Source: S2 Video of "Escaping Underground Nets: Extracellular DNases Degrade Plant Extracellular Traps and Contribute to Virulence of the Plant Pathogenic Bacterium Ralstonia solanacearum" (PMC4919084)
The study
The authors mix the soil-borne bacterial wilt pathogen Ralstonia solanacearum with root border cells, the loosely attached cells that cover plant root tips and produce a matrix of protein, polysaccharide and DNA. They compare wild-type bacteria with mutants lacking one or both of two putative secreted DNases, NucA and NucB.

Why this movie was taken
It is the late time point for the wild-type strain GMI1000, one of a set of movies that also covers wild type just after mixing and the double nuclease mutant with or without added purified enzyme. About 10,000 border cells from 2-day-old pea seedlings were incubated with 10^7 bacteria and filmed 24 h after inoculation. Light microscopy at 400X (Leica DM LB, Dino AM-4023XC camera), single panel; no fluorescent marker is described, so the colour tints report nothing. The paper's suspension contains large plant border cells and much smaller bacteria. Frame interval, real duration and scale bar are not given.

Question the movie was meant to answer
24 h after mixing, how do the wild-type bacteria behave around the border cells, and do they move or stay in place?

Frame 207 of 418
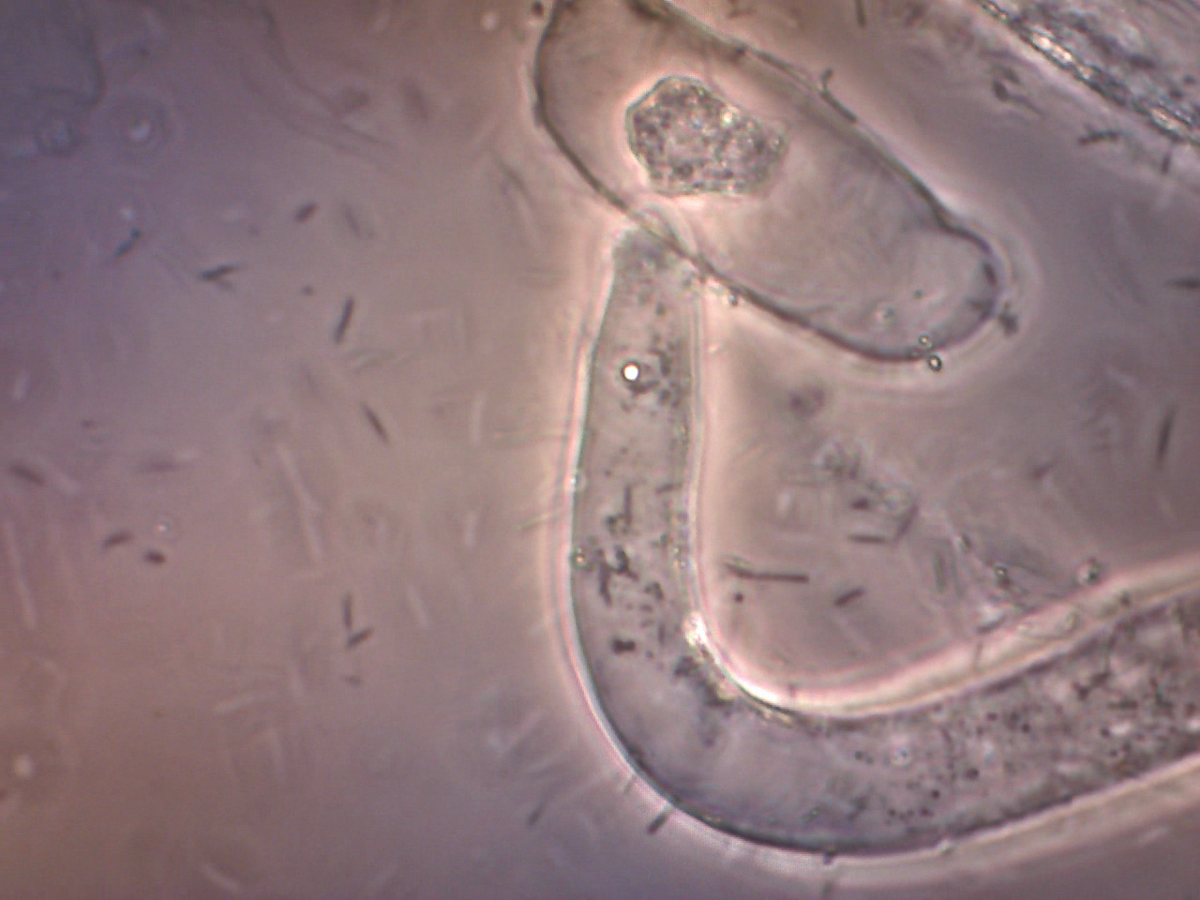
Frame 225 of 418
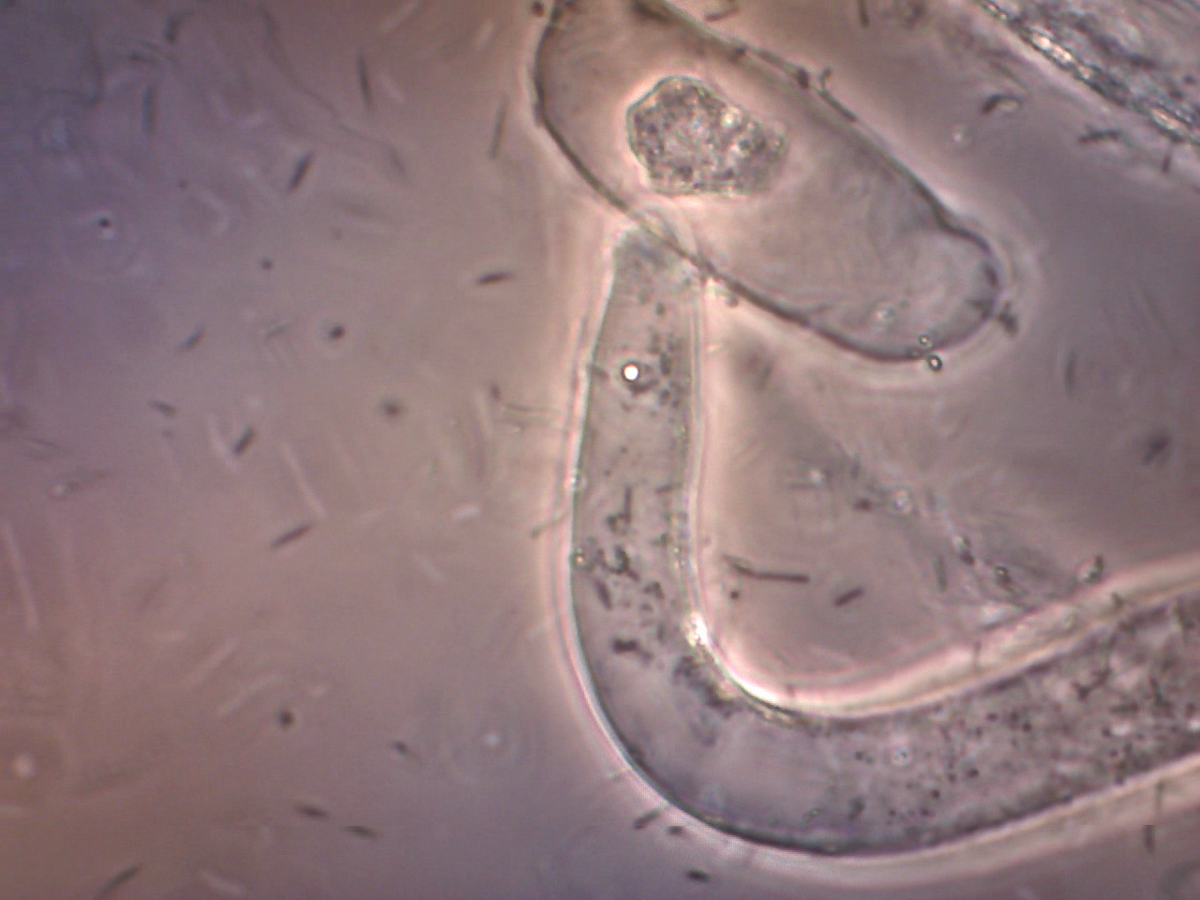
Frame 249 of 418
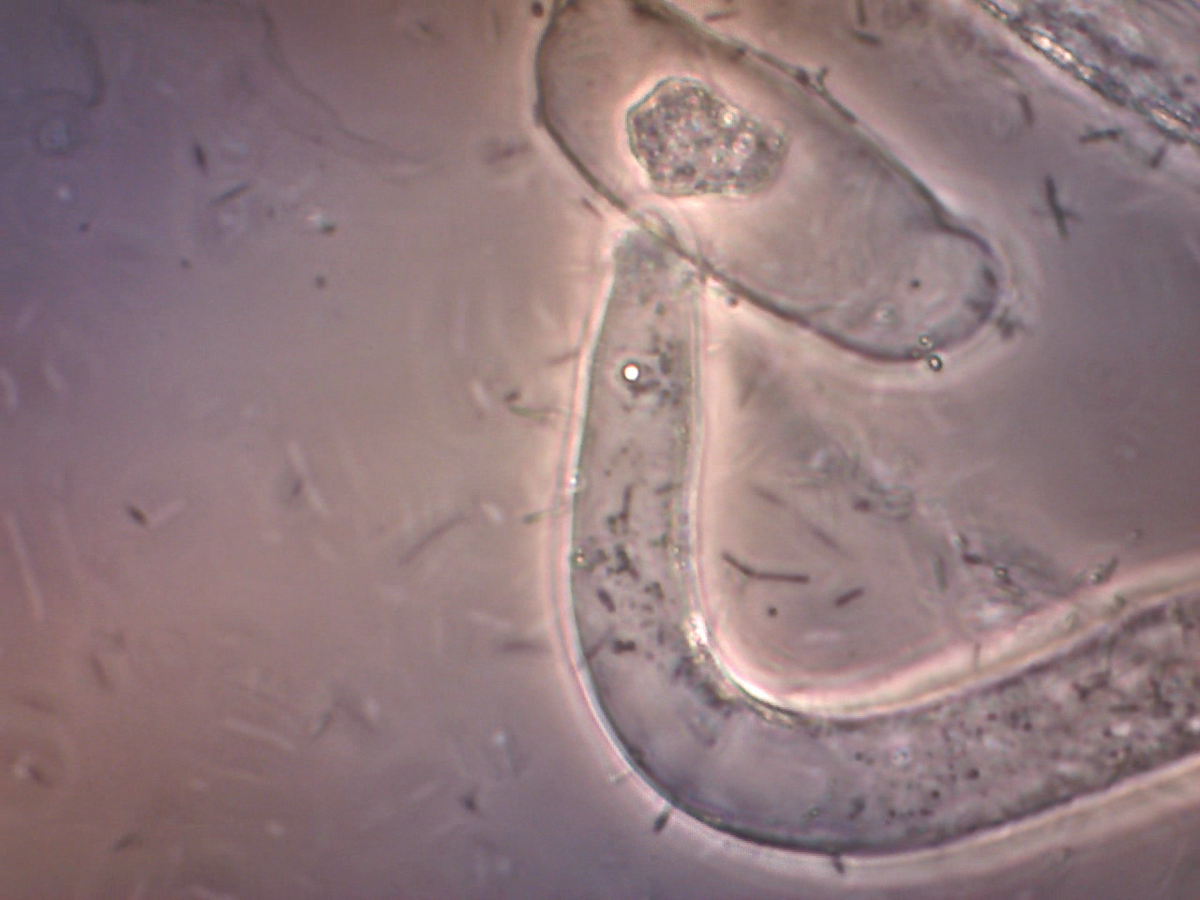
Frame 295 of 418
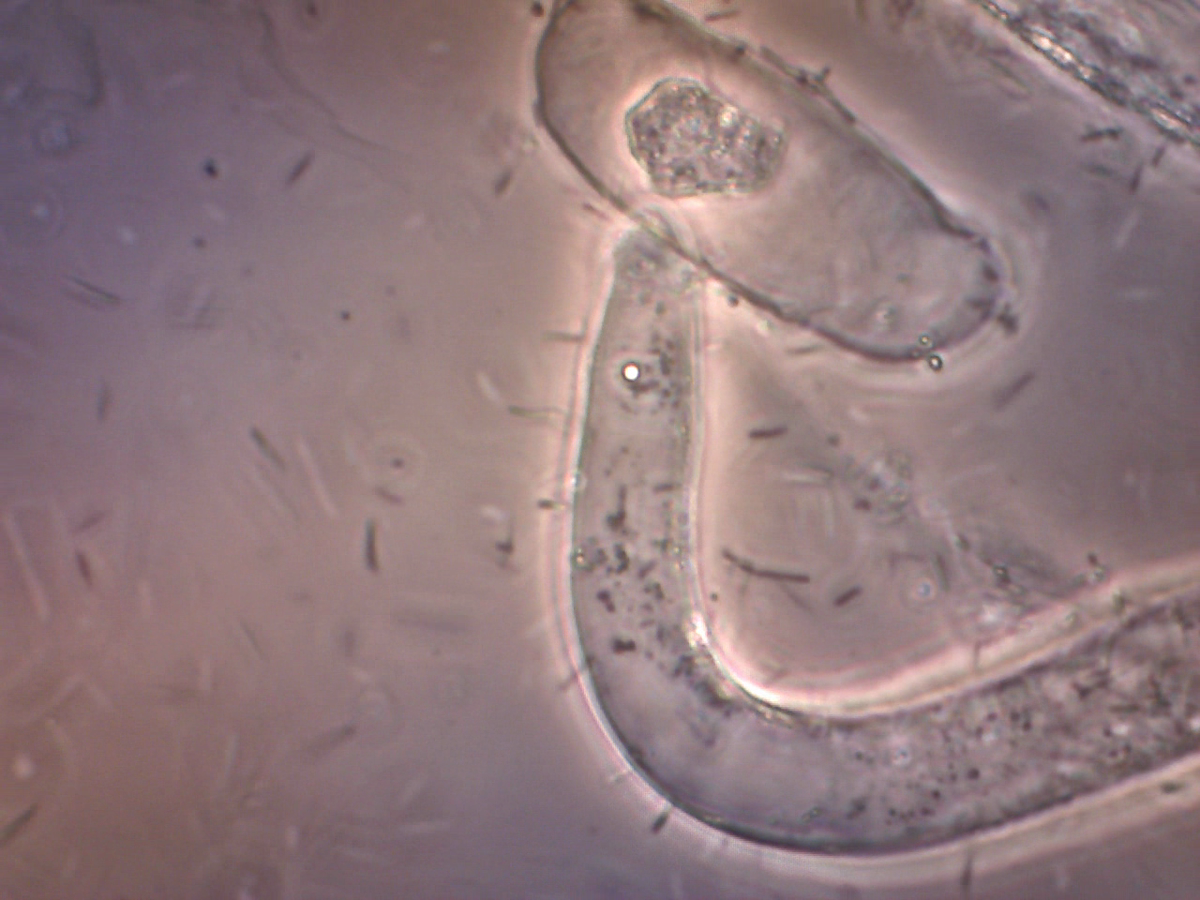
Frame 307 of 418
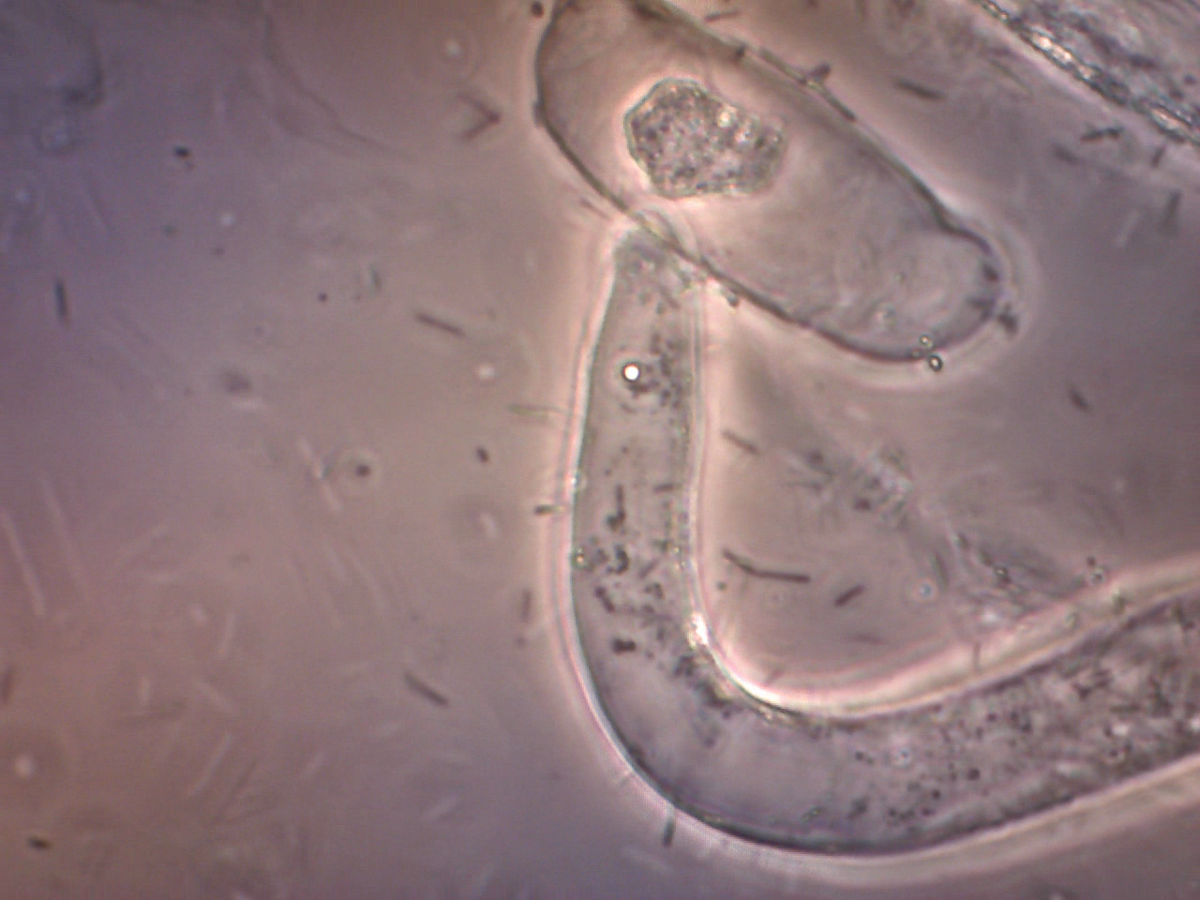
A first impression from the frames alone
Granular band changes from a faint streak with one held rod into a lasting clumped patch, just as a drifting body passes and the held rod leaves. Seen: up to about frame 203 the band is a faint streak with one dark spot and a slanted rod that has been held since frame 1. Between frames 191 and 225 a dark rounded body creeps past. A chain of rods forms and breaks, the long-held rod leaves, and the band then looks more granular and spread. It keeps small bright and dark grains to the end, while free rods nearby are exchanged. Inference: the band could be a soft residual matrix strand that was mechanically disturbed or partly cut, losing one bacterium and then collecting other cells or debris. That would make release a matter of force on weakened matrix as well as of enzyme. A focus change is a weaker explanation, because the refractile granule and the walls look equally sharp, but the band may lie at another depth.

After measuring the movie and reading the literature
Held bacteria swing and leave; strand merely flickers
Beside one root border cell, three wilt bacteria held near a grainy strand swing and leave during the film, two while a rounded body drifts past at a distance and one with no such body in view, and the strand keeps changing its look throughout.

First, what cannot be tested: the movie has no DNA or sugar stain, no flow control and no time scale, so the cause of release and the nature of the strand stay open.

A soft, grainy band crosses the crook of a bent pea border cell 24 h after wild-type Ralstonia was added. The first reader saw it turn from a faint streak into a lasting clumped patch as a rounded body drifted by and a held bacterium left, and suggested force on weakened matrix.

The departure is real. The rod, pinned since frame 1, gains an end-to-end partner by about 140; the chain bends and breaks at 192-194, the stub swings and is gone by 209-211. It is one of three departures I followed in this crook. A second cell leaves at about 189 and a third swings from 256 and is gone by 267. Two of three fall during the body's passage, which counts for the first reader; one does not, which counts against.

The band change is weaker than described. It is granular in frame 1 and its contrast does not step. Its pattern does shift near 190-205 and does not return, and a ringed grain appears by 207. But a larger short-term change comes at 338, as other grains and dark bodies gather, and a longer-baseline test peaks at about 171, before the body is clearly visible.

The body is about 120 to 220 px from the departing rods, and the lower band does not jump at the break (distances inferred). Shared flow is not excluded. Drift and whole-field focus change are; local depth change of the strand is not.

The simplest account is loose tethering with exchange of cells and grains. All three departing rods swung or touched another bacterium first, but a rod with a partner also stays to the end, so pulling by a partner is only an idea. In the nuclease mutant, three candidate losses proved to be shifts over short distances, not clear escapes. This withdraws my earlier claim of release without the enzymes and fits the paper better, but three against three, picked differently, is no test.

The paper already claims trapping and escape and shows bacteria on strands (Fig 1); Fig 2 shows stained strands at early times. Individual departures are not described in the passages I read. This is a small new case of a known behaviour.

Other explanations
1. Disturbance or cutting of the strand by the passing body or by flow that carries it (about 12%). For: 2 of 3 departures and a pattern shift fall in its passage; it passes over the upper band. Against: 1 of 3 departures without it; about 120-220 px from the rods; lower-band registration moves only about 0.1-0.4 px at the break and at most about 1 px to frame 216, with appearance changes contributing; pattern change began at about 171 and is larger at 338.
2. Local focus or depth change of the strand (about 8% as whole cause, plausible contributor to the band's look). For: soft edges, ringed grains. Against: no sharpness step in three nearby objects, but these may lie at other depths; rod losses are lateral.
3. Tethers weakened by NucA/NucB (about 10% as the immediate trigger; more likely as background). For: 3 full departures in wild type against 0 of 3 followed in the mutant, in line with the paper. Against: bulk DNA did not fall with wild type at 6 h (Fig 4C); tiny numbers, unequal selection, unknown frame intervals. Not tested here.
4. Grains or end-on bacteria settling on the band. This is part of the best explanation for the ringed grain rather than a separate cause: bright grains come and go at about (820,470) before and after, and dark bodies gather at 290-345.

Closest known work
Nearest opened: PMC4919084, the source: same system; trapping and escape are claimed and cells on strands are shown. What is left is only the detail of three single departures at one strand. PMC10630192 (opened, passages): pine root mucilage holds bacteria, not freed by gentle agitation; similar holding, other plant and bacteria, speaks against easy mechanical release. PMC4389265 (opened, passages): neutrophil traps on vessel walls only partly removed by DNase; animal system. PMC5491521 (abstract only): bacteria on surfaces held by tethers that detach and re-attach; same kind of behaviour on glass, but it reports that tethers do not let go together. PMC6476171 (abstract only): DNase reverses border-cell trapping of lead.

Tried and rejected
Band contrast over time: no step. Release in the mutant without nucleases: suggested by 8 automatic candidates in S3, rejected for the 3 followed frame by frame, which moved but did not swim off. The rod at (280,438) swings to about (320,455) and stays to at least 130; the one at (755,61) moves up and stays to at least 270; the one at (212,267) moves onto its neighbour, and one of the pair is seen swung below it by 88 and is out of view or merged by 96. Held-object counts (7 of 909 in S2, 8 of 1246 in S3, 4, 5 and 0 in S4, S5, S1) are not rates: the detector includes plant detail and pivots, and it missed departure 3. First rod-site points and the 'darkspot', 'shortfix' and 'heldrod' patches in checks were about 20 px too low (title strip); redone in a check. Dark-spot registration in a check discarded. First script ran out of memory. Literature search on force-driven release from DNA strands found nothing close.

